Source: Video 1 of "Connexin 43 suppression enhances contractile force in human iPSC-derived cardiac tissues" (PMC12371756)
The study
The authors grow cardiomyocytes from human induced pluripotent stem cells (line 201B7) on a soft fibrin gel to make sheets of cardiac tissue. They use an AAV6 virus to raise or lower GJA1, the gene encoding the gap junction protein connexin 43, and test contractile force and synchrony of the whole tissue.

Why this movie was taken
It shows the control for the knockdown experiment, a tissue treated with AAV6 carrying a scramble shRNA, on day 41 (counted from the differentiation timeline; cells seeded on the gel on day 29, virus added the next day). Microscope videos were recorded that day for motion analysis. The view is a single panel that appears to be transmitted light, with no fluorescent marker shown. Frame interval and scale are not given, and no pacing is mentioned for this movie.

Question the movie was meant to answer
What movement, if any, does the control tissue show, and how does its timing compare between neighbouring cells and regions?

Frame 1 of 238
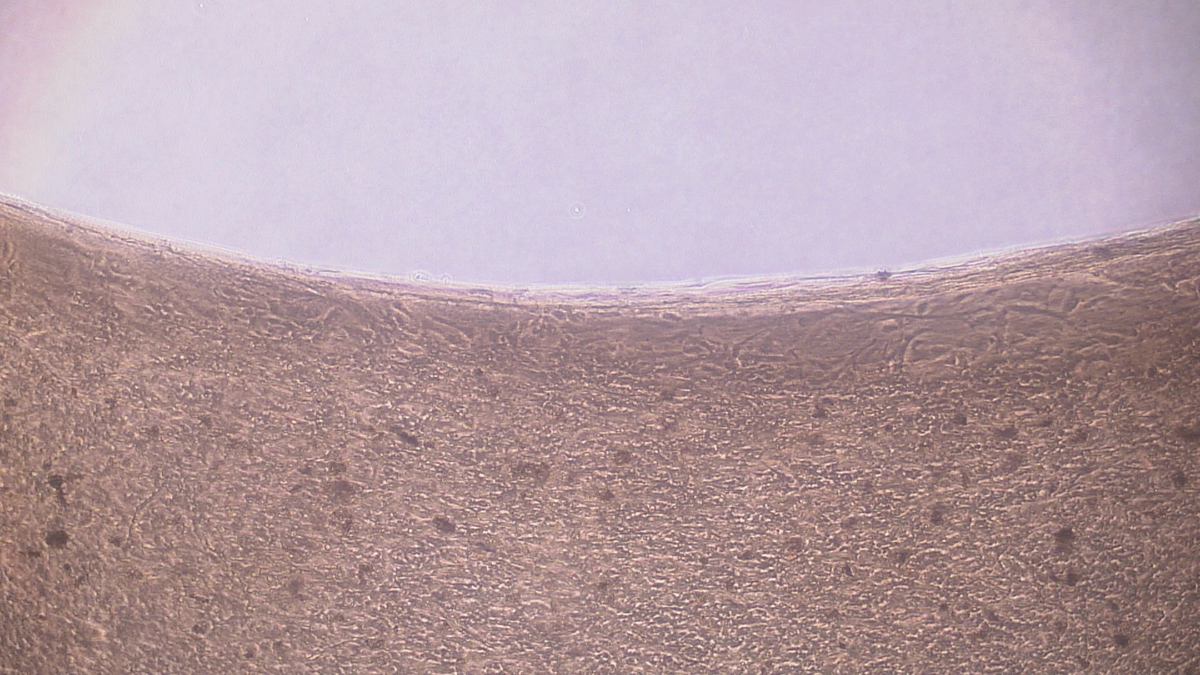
This tissue is a sheet of human iPSC-derived cardiomyocytes on soft fibrin, a gel compliant enough to let the cells shorten and pull on it with each beat. In cardiomyocytes generally, an action potential opens L-type calcium channels, the entering calcium triggers release from the sarcoplasmic reticulum, and the myofibrils shorten until calcium is pumped away. Gap junctions, built largely from connexin 43 in ventricular-type cells, pass depolarising current to neighbours, so one pacemaking site can recruit the whole sheet. The scramble shRNA should leave GJA1 expression intact, making this the reference for how well a normally coupled tissue keeps time.

By day 41 the cells form a dense, continuous layer without obvious gaps, and many of their refractile outlines run roughly parallel to the free border. That border bows inward and carries a thin band of long, taut strands, which suggests that the tissue holds resting tension between anchored regions; the strands may be gel matrix, stromal-like cells or both. The scattered dark clumps are probably dead cells or small aggregates. One frame cannot tell whether the tissue is relaxed or contracting, and connexin 43 is not visible here, so coupling must be inferred from how neighbouring regions move.

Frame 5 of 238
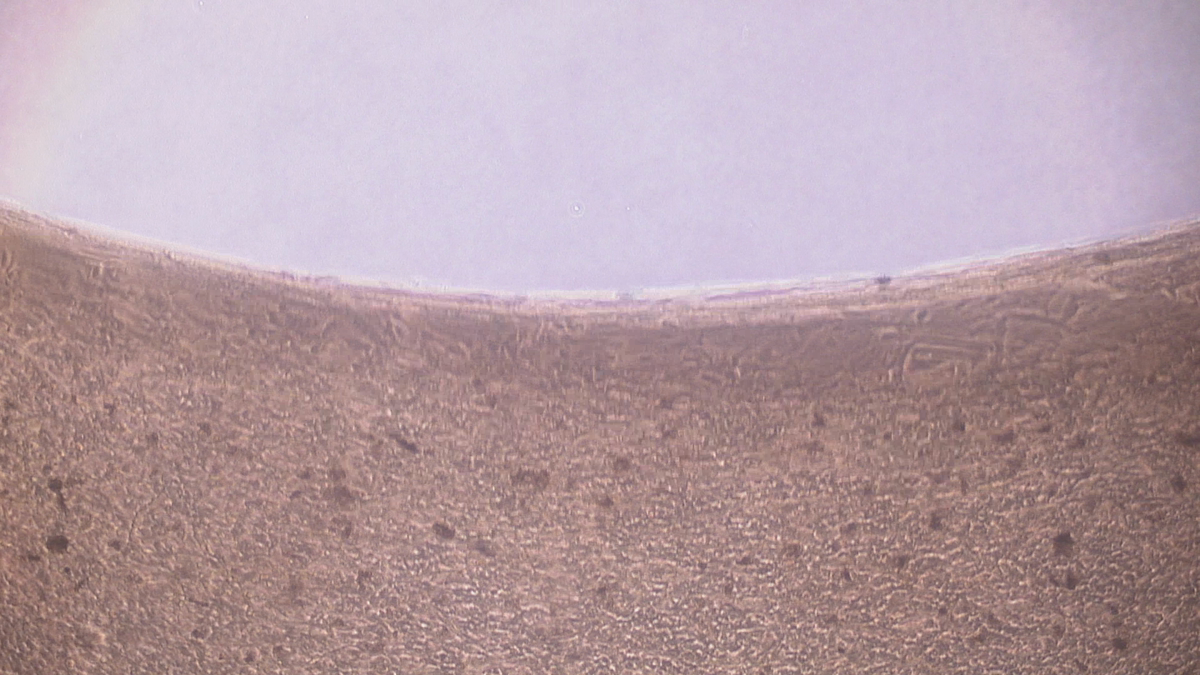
The tissue has begun a beat: the cardiomyocytes pull the sheet and its free border inward, away from the cell-free area. A first faint shift is already present at frame 4, clearest on one side of the sheet and almost absent on the other; by frame 5 every region is moving. Tissue near the border has moved about twice as far as the deep tissue, which argues against a stage movement, since that would carry all regions equally. The cell outlines blur along the direction of travel, most near the border, so the blur is probably mostly motion during the exposure.

This abrupt onset fits an action potential releasing calcium across many cells almost together, so the starting frame was probably the relaxed state between beats. The head start of one side is only a small fraction of a frame. It could mark the side from which activation spreads through gap junctions, although contracting cells also drag passive neighbours through the shared gel, so the order of movement alone does not prove the order of excitation.

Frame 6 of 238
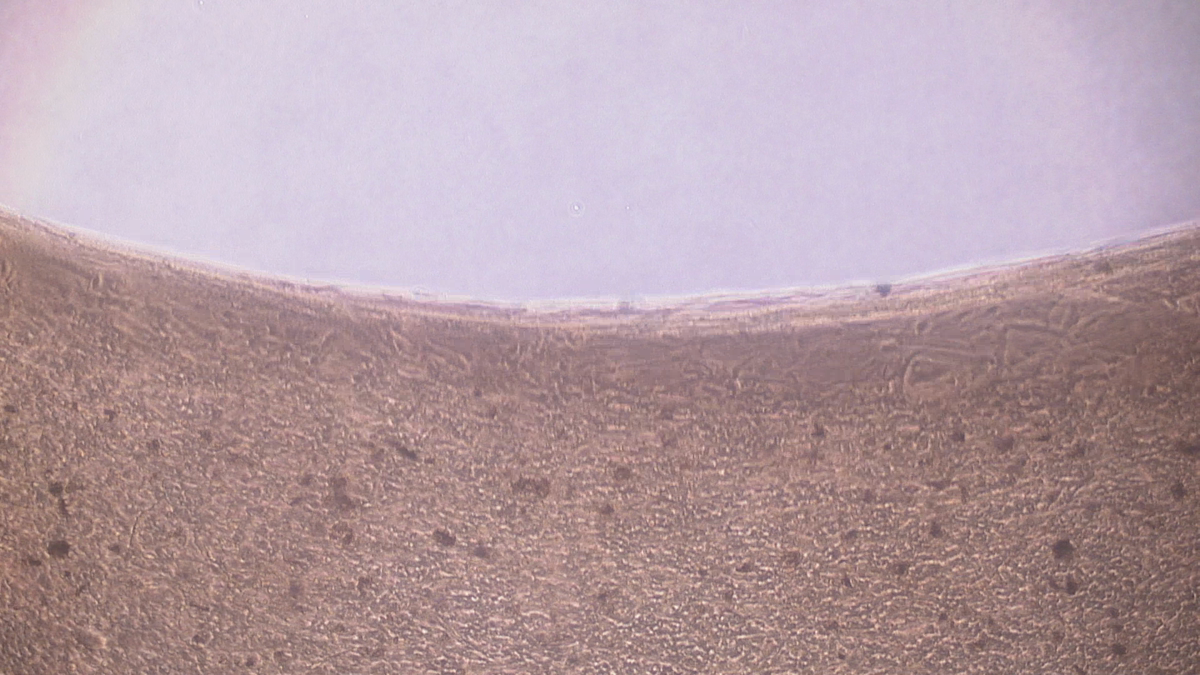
The cardiomyocytes are still shortening, and the sheet is moving as fast as or faster than in the previous step. The free border and the clumps on both sides move further inward, and by now the tissue has covered roughly half of the distance between its start and the strands' and clumps' present course inward, with no sign of slowing. The shift is larger in the middle of the sheet, near the border, than in the deeper clumps toward either side. Tissue between them is therefore being compressed, as expected if the free edge yields while deeper or lateral regions are held by the gel and their neighbours. The larger shift near the edge may reflect freedom to move rather than stronger or earlier contraction.

Cells near the border remain strongly smeared along the direction of travel while the slower, deeper tissue is sharper, so the blur follows local speed and is probably mostly motion. Myofibril force is therefore still rising against the stretched gel. All the regions I can follow move the same way, and the side that led at frame 4 remains slightly ahead in its own travel.

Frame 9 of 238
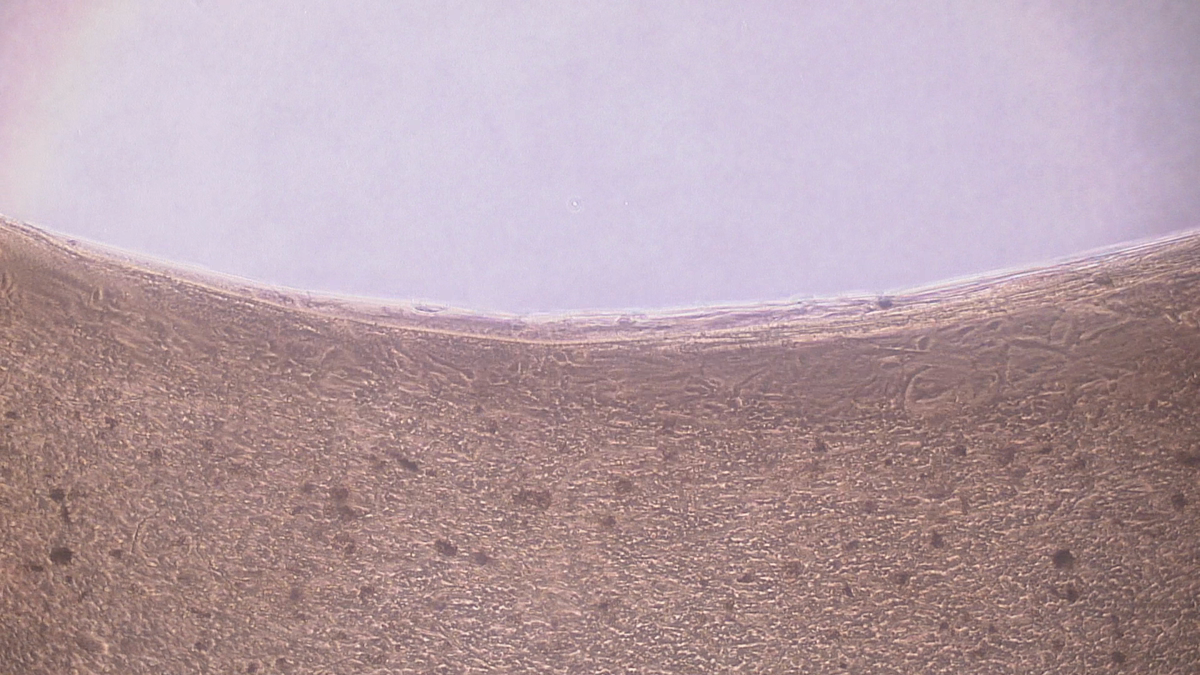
The cardiomyocytes are still shortening, but more slowly: the border strands and inner clumps keep moving into the sheet with a smaller step each frame, and the last is only a fraction of the first. By now the tissue has made more than nine-tenths of its inward travel. This slowing is expected when myofibril force nears balance with the stretched gel, although no reversal marks a peak yet. A floating speck in the cell-free area drifts slightly the opposite way, probably carried by medium that the beat stirs.

The inner side of the border band travels further than its outer edge, so the band widens and its strands separate. Probably the contracting cells behind it are pulling on a more passive rim, though a change in tilt or focus could contribute. Tissue just behind the rim remains compressed toward the deeper clumps.

Clumps on both sides keep moving inward together, each by now close to the end of its own travel. That fits well-coupled contraction, but mechanical drag could still contribute.

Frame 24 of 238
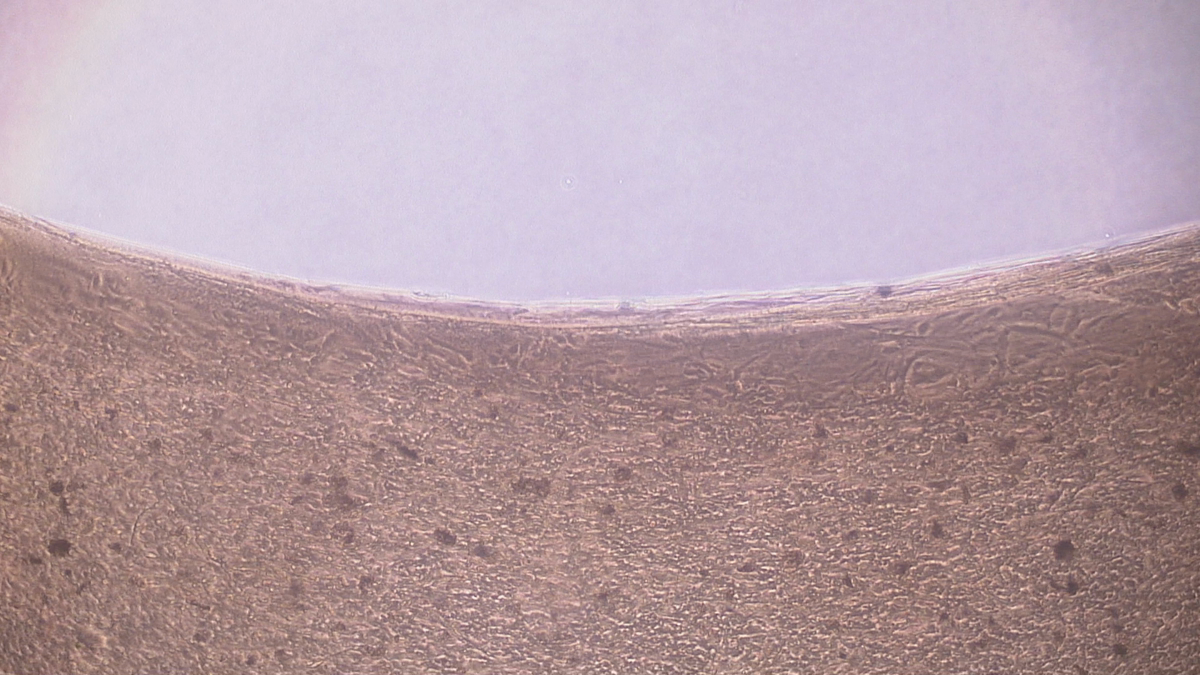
The cardiomyocytes have reached the peak of the beat and begun to relax. The border and clumps creep slightly further inward until about frames 11 to 12, barely move through frame 14, then reverse, with a clear return by frame 17. The return toward the cell-free area is still speeding up at frame 24, when about half the travel has been recovered, so relaxation is unfinished. Falling cytosolic calcium, as SERCA and the sodium-calcium exchanger clear it, would let cross-bridges detach while the stretched gel and rim pull the sheet back.

The border moves back further than the deeper clumps, so the tissue between them lengthens again, and the rim narrows slightly. This uneven recoil supports real relaxation over whole-field drift. The side that started the beat first is also ahead in relaxing, by a little under half a frame at mid-return. Cells that repolarise in the order they were activated would do this, although tethering and shared elastic recoil could also shape the order.

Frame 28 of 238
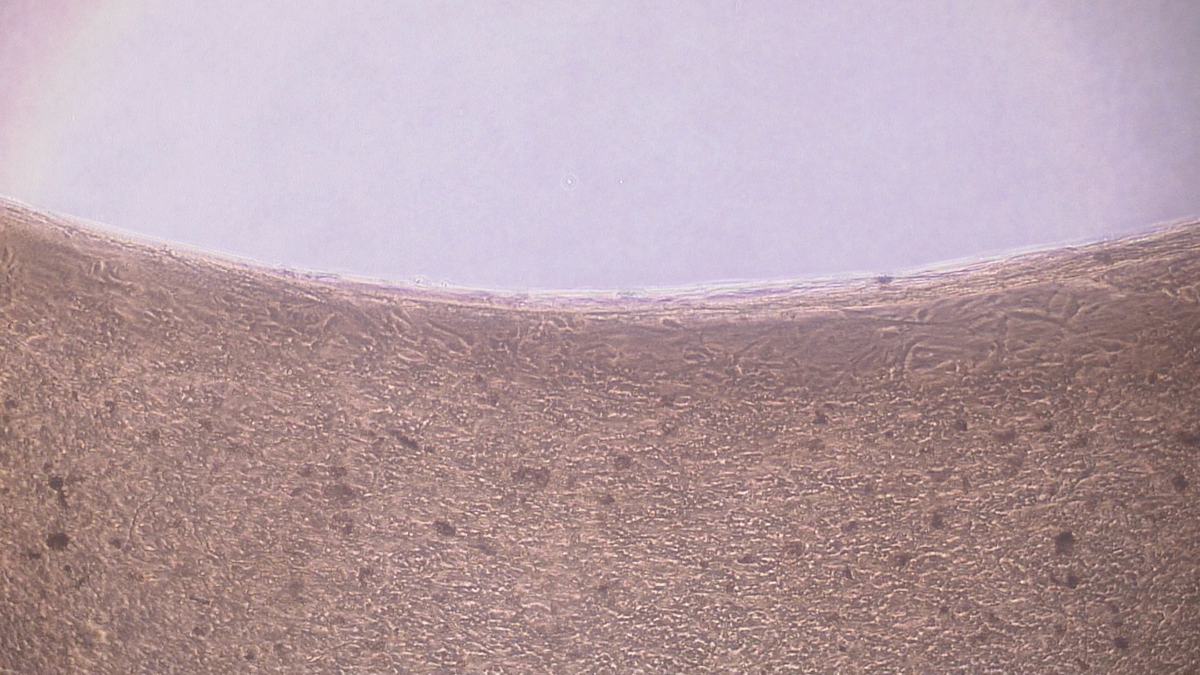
The cardiomyocytes are nearing the end of relaxation. The sheet recoiled fastest around frames 25 to 26, and the steps shrink by frames 27 to 28, when more than four-fifths of the inward travel has been recovered. Half of the return took until about 12 frames after the peak, whereas most of the shortening took only about four frames. That asymmetry fits calcium being released quickly but cleared more gradually by SERCA and the sodium-calcium exchanger, with cross-bridges detaching as it falls. Drag within the soft gel could also slow the return.

Since frame 24 the tissue near the rim has moved back furthest, the middle clumps somewhat less, and the deep clumps toward either side roughly half as far as the rim. The tissue near the free edge therefore recovers most of the displacement, which again favours local recoil over field drift. Both sides return over the same frames, with the side that led the beat still a fraction of a frame ahead.

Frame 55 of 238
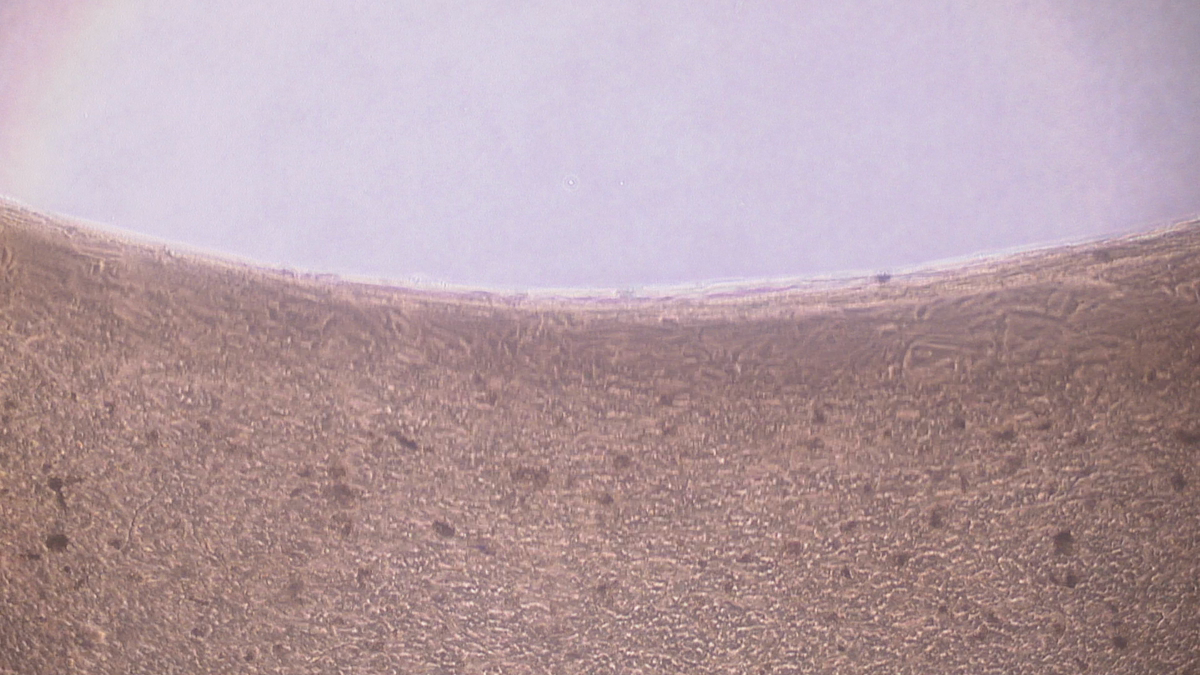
The cardiomyocytes have finished relaxing, rested and probably started a second beat. After frame 28 the rim and clumps move only slightly further toward the cell-free area, settle by about frames 33 to 37, and then hold nearly still through frame 51. This looks like diastole: cytosolic calcium is presumably low, and passive tension in the gel and rim sets the tissue's resting length.

By frame 55 the rim and central clumps have shifted back inward, and cell outlines smear along that direction, much as at frame 5. The onsets are therefore about 50 frames apart. With no pacing mentioned, a spontaneous pacemaker site probably drives the sheet, but one interval cannot establish regularity.

The smearing spans much of the width near the rim, suggesting those regions start together within a frame. Deeper tissue stays sharper, which could reflect either smaller motion or a later start.

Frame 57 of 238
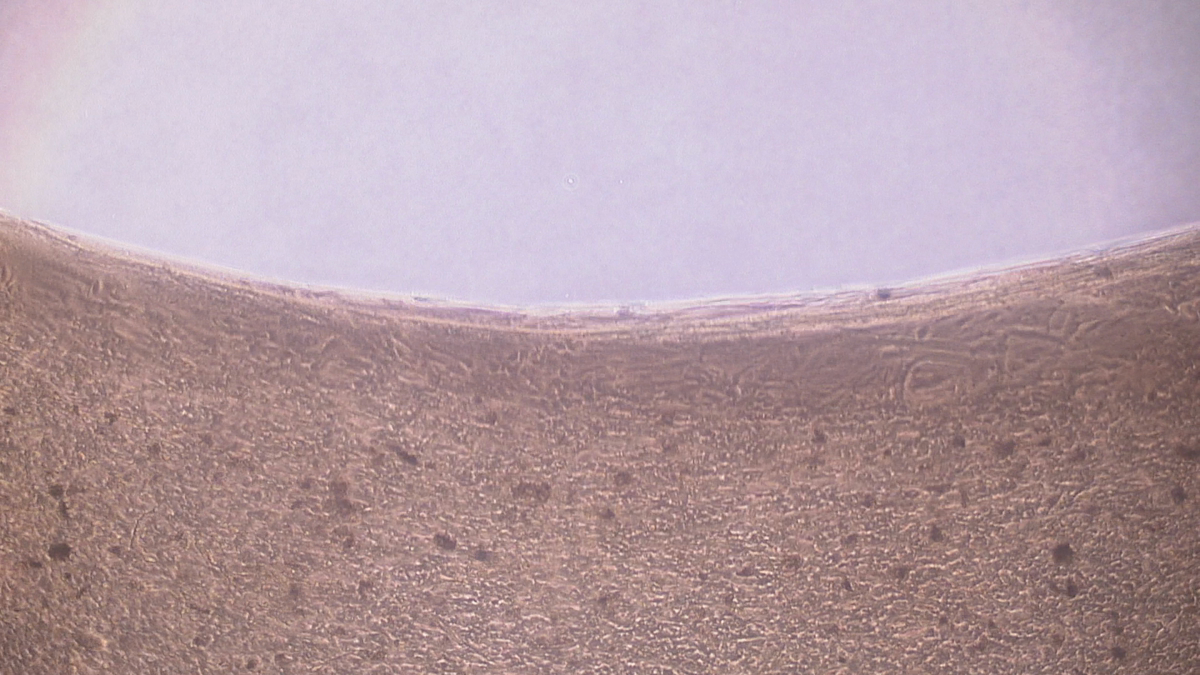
The cardiomyocytes are now clearly shortening in a second beat, which confirms the onset suspected at frame 55. The rim and the clumps just behind it move inward by large, nearly equal steps over the two frames, with perhaps slight slowing in the second. The early rise of force therefore again takes only a few frames, as expected if calcium release is rapid and closely timed across many cells.

The deepest central clumps move only a little over half as far as those nearer the rim, so the tissue between them is compressed as in the first beat. Deeper regions on both sides are already moving in the first of these steps. Their sharper outlines at frame 55 are therefore better explained by smaller motion than by a delay of more than about a frame.

The side that led the first beat leads again, reaching half of its own travel about a fifth of a frame before the other side. A repeated order suggests that activation spreads across the sheet from that side, probably through gap junctions, although mechanical pull can also align neighbours and shape this order.

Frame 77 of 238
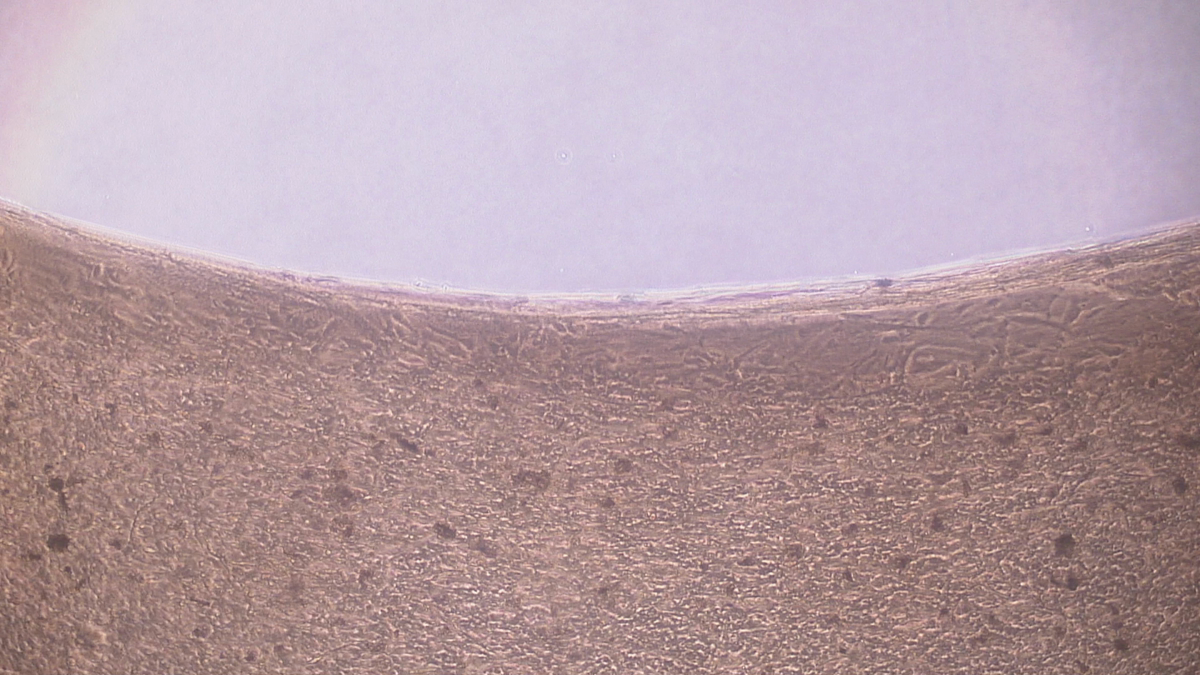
The cardiomyocytes have passed the peak of the second beat and are now relaxing. From frame 57 the rim and central clumps make most of the remaining quarter to third of their inward travel by frame 60, in shrinking steps, and peak at about frames 61 to 62. They then turn slowly, have given back about a tenth of the travel by frame 67, and recoil faster through frames 74 to 77. The peak comes about 7 frames after onset and half the return about 19 to 20 frames after onset, as in the first beat. Similar calcium release and clearance kinetics in each cycle would explain this.

The brief plateau probably marks a balance between cross-bridge force and the stretched gel and rim. As calcium falls, that stored elastic strain pulls the tissue back toward the cell-free area. Central clumps have returned further than the deep lateral ones, and the rim band has narrowed again, so the same uneven recoil recurs. The side that started first again returns a little under half a frame ahead of the other, as expected if repolarisation follows activation across a well-coupled sheet, although elastic recoil is shared.

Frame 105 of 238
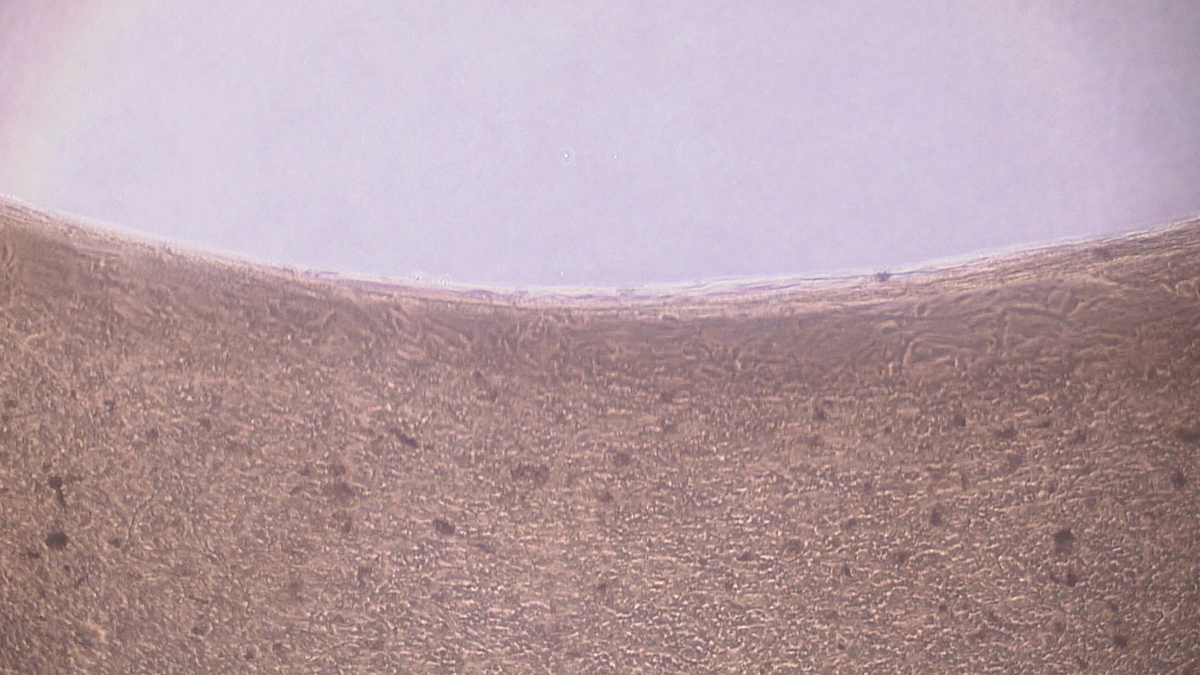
The cardiomyocytes have completed their relaxation, rested and probably begun a third beat. The rim and central clumps recoil most of the remaining way by frame 82, settle by about frames 86 to 91 and hold nearly still through frame 100. The tissue returns to nearly its earlier resting position, so the gel and rim behave elastically, with no obvious residual shortening between beats.

At frame 105 the rim and central clumps have edged inward, and cell outlines smear along that direction across the width near the rim, while deeper tissue stays sharper. This repeats the onsets at frames 5 and 55, so two successive cycles each last about 50 frames. Such regularity fits one dominant pacemaker site recruiting the sheet, although unreported electrical pacing would look the same. The repeated smearing suggests broad activation within about a frame, but shared mechanical pull could still mask short conduction delays.

